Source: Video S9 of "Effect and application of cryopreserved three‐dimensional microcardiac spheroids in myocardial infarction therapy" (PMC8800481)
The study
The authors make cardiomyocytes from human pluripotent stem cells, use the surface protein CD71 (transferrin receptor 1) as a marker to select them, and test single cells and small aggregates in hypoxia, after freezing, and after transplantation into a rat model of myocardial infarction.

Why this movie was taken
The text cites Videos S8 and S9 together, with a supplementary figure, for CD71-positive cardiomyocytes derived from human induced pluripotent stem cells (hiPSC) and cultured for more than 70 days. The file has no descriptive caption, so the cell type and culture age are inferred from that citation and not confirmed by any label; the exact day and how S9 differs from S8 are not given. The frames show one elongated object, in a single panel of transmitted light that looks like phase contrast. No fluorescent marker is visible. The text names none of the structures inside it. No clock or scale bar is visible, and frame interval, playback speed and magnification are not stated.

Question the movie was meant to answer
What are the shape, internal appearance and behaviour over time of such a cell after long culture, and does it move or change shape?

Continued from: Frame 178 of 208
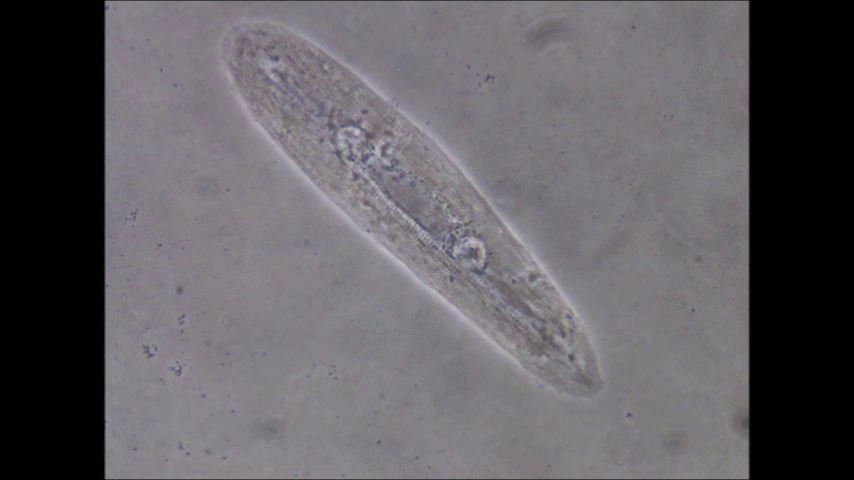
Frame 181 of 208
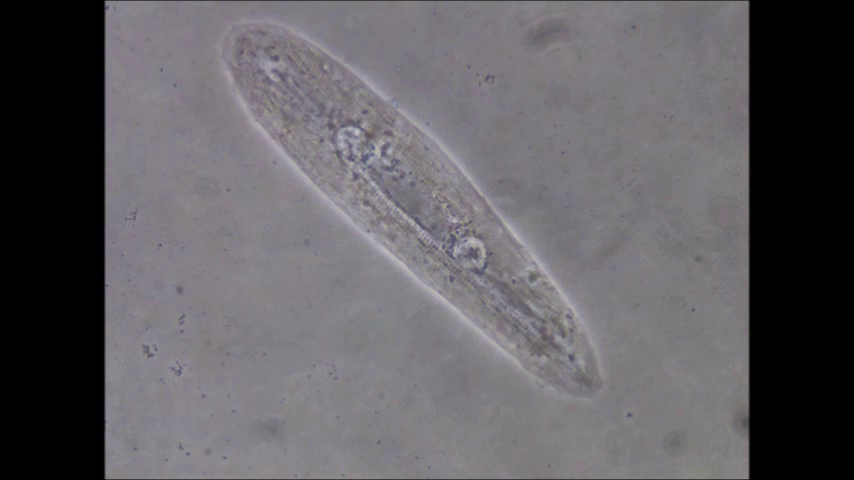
The cell most likely remains at rest, with no clear third contraction. The lengthwise streaks beyond the granular body look a touch more distinct, but the texture of the empty background changes as the video encoding refreshes from frame 178, which points to compression rather than myofibril activity. The central ridge also keeps its cross-bands, whereas they blurred at the strong phase of both earlier episodes, and the flank crease does not return. The tips, the two rounded bodies and their granules hold their places.

The rest since about frame 125 now spans some 56 frames, still short of the earlier pause of about 60, so the cell is not yet late for a regular slow rhythm. If a pacemaker drift is under way, the membrane is probably still below threshold and the cross-bridges mostly blocked. Bands blurring together with coarse streaks and a renewed crease would be needed to call a third beat.

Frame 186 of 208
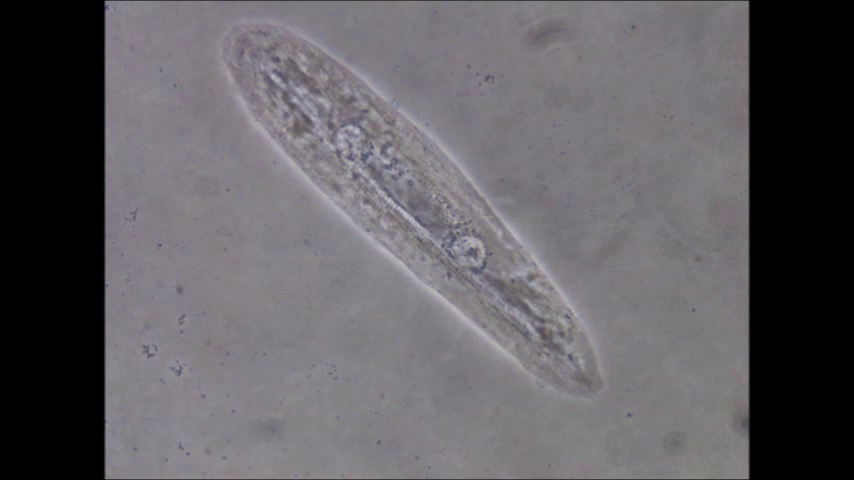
The cell begins a third contraction, making slow, fairly regular spontaneous beating the best reading. At frame 182 the cytoplasm beyond the granular body turns streaky, and by frame 186 it is coarsely mottled. The cross-bands blur strongly on the ridge beside the dark-centred body, though they persist toward the granular body, and the crease returns along the flank, largely meeting the criteria I set.

Onsets are now about 83 and then 78 frames apart, so this beat came a few frames earlier than predicted. With no neighbours in view, the rhythm probably comes from the cell's own membrane drift or calcium cycling, though external pacing cannot be excluded. As calcium rises, cross-bridges probably pull myofibrils together and buckle the slack cortex. The dark-centred body moves inward by about 0.3% of the cell's length while the outer edges of the tips almost hold, so shortening again stays mostly internal.

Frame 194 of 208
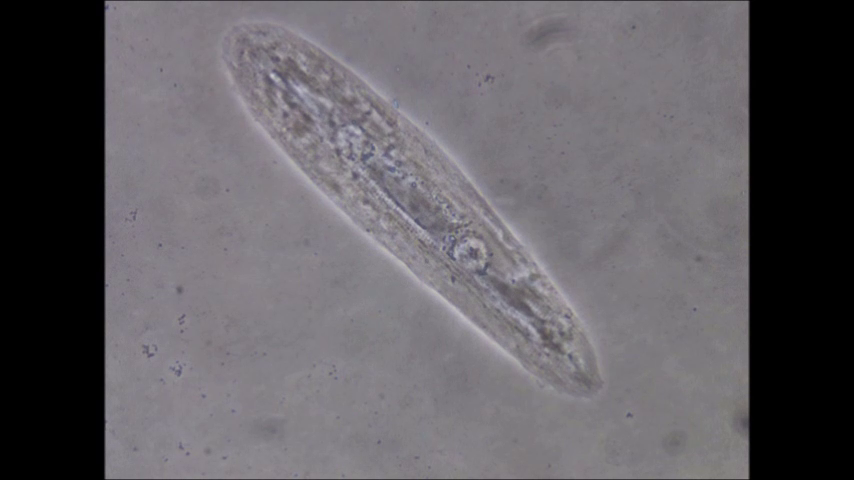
The cell passes the peak of its third contraction and begins to relax, again in stages. The streaks near both tips are strongest at about frames 188 to 193. Cross-bands start to sharpen beside the dark-centred body at frame 191, while those streaks stay strong; the streaks beyond the granular body begin to soften only at frame 194, and the flank crease persists.

The dark-centred body swings from its inward position to slightly beyond its resting place at frame 194, leaving the two rounded bodies about 1% farther apart than at rest, just as in the first two cycles. Probably SERCA and the sodium–calcium exchanger are lowering calcium, so the central sarcomeres lose tension and regain register while the ends still pull on them. Three repeats of this exchange make a random disturbance unlikely. The outer edges of the tips shift by about 0.1% of the cell's length at most. If the timing repeats, the streaks should be nearly gone by about frame 198.

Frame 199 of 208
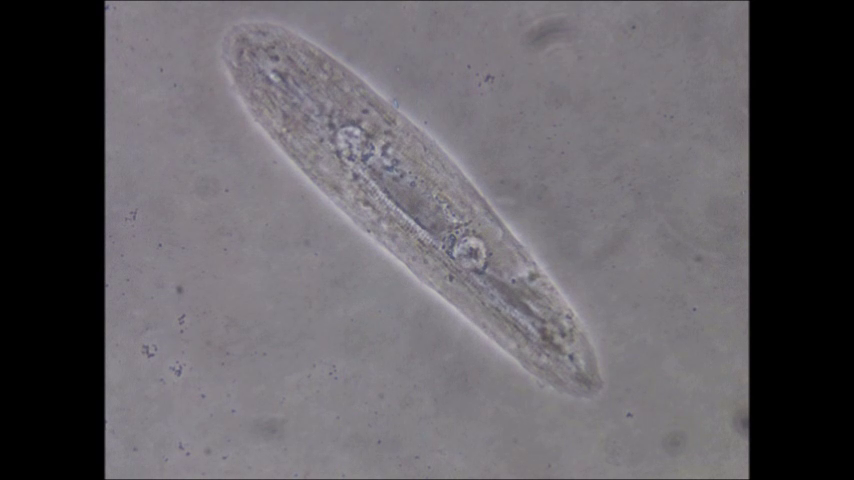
The cell carries its third relaxation close to completion, on the schedule set by the first two. The streaks beyond the granular body soften sharply at frame 196 and give way to finer lengthwise texture by frame 199, when about a fifth of the change remains. Cross-bands sharpen along the central ridge. The flank crease beside the dark-centred body is the slowest to go, still plain at frame 198 and shrinking to a blunt remnant at frame 199. This stage comes 17 frames after the onset at frame 182, against 16 in the two earlier beats.

The dark-centred body returns at frame 196 from its slight outward overshoot to its resting place, as expected when the ends stop pulling on the middle. Probably calcium is now near its diastolic level and few cross-bridges remain attached, so titin and other elastic elements restore sarcomere length and register while the buckled cortex flattens. Three similar recoveries make a reproducible twitch much likelier than compression alone. The outline barely moves, and the cell does not crawl.

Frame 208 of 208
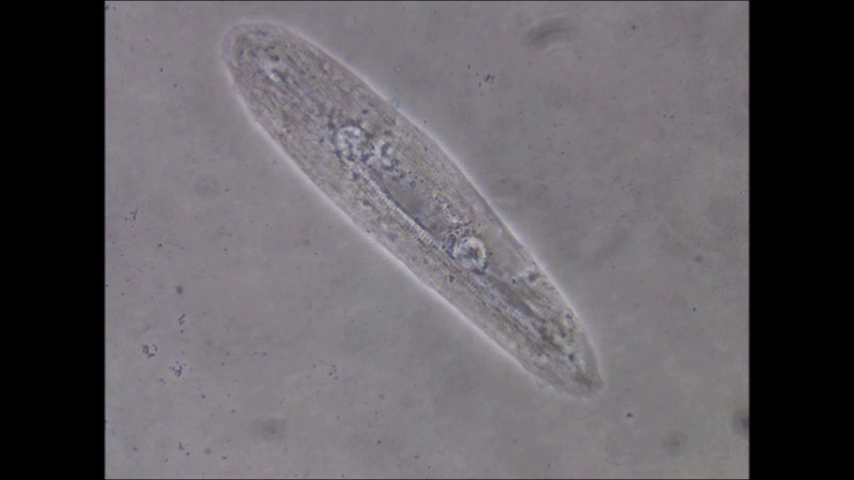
The cell all but finishes its third relaxation and returns to rest as the movie ends. The blunt remnant of the flank crease beside the dark-centred body holds to frame 201, drops by half at frame 202 and leaves only a faint trace after frame 204, much as it lingered after the earlier beats. Both rounded bodies sit in their resting places. The central ridge keeps its cross-bands at a steady apparent spacing, as expected if calcium has fallen, cross-bridges have released and titin has restored sarcomere register.

Across the movie, the cell keeps its long, tapered shape and does not crawl. Three similar cycles, each lasting about 22 frames and beginning 83 and then 78 frames apart, fit slow, probably spontaneous beating with mostly internal movement between held tips: the middle shortens by about 1% at first, then is stretched past rest as it relaxes ahead of the ends. The aligned bands support a cardiomyocyte with organised sarcomeres, but without a time scale, calcium signal or marker, its rate, pacemaker mechanism and identity remain unconfirmed.

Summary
The cell is probably a single, long-cultured hiPSC-cardiomyocyte that contracts slowly and repeatedly while its overall shape holds. Fine cross-bands on the ridge between its two rounded bodies fit sarcomeres aligned in register. Three contractions begin at frames 21, 104 and 182, are strongest at about frames 26–30, 110–114 and 188–193, and have largely faded by about frames 42, 125 and 204. Each time, the cytoplasm toward the tips becomes coarsely streaked, the bands blur at least partly and a crease appears along one flank. The two rounded bodies first draw together by up to about 1% of their spacing, then move about 1% farther apart than at rest, then return. Bands beside the dark-centred body start to return first, then the streaks soften, and the crease goes last. The cell is quiet between episodes.

From other work, calcium release lets myosin pull on actin, and calcium removal lets cross-bridges detach while titin restores sarcomere length. That sequence probably explains a rise over some 5 to 8 frames and a slower fall, but the movie reports neither calcium nor voltage. Most pictures are held for two to four frames, which limits exact timing.

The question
The movie answers the question largely for shape and movement. The cell is a long, tapered spindle with lengthwise streaks, granules around two rounded bodies and a banded central ridge, clearest at frames 178 and 208. It does not crawl or visibly change overall shape: the outer edges of its tips yield by only about 0.1% of its length. The interior does move, as frames 30 and 113 show, and three similar cycles with onsets 83 and 78 frames apart make slow beating the best reading. Appreciable whole-cell shortening is not seen. In the companion Video S8, a crowded layer of cells moves about every 10 frames, so this lone cell would be much slower if both play at the same speed, which is not stated. Beat rate, external pacing, cell identity and culture age remain unresolved.

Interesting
The cell contracts internally between held tips (frames 107 and 186). Firm end adhesions could make the twitch nearly isometric, or contraction could be weak. I am confident of the held tips, less of the cause. In other hiPSC-cardiomyocytes, stiffer substrates suppress whole-cell shortening without quieting individual sarcomeres (PMC13574337). Traction force microscopy, before and after softening the substrate, would separate these.

The middle of the cell relaxes before the ends in all three beats, and the spacing of the two rounded bodies overshoots its resting value while the end streaks are still strong (frames 31–33, 112–117 and 194–195). The still-active ends probably stretch the middle, because calcium leaves or force fails there sooner. I am fairly sure of the order, since movement and bands agree, but not of the cause. Fast calcium imaging with a fluorescent Z-disc reporter would test it.

The two rounded bodies may be two nuclei, suggesting karyokinesis without cytokinesis, or fusion. Confidence is low, because vacuoles could look similar. A live DNA dye would settle their identity, and lineage imaging could distinguish failed division from fusion.

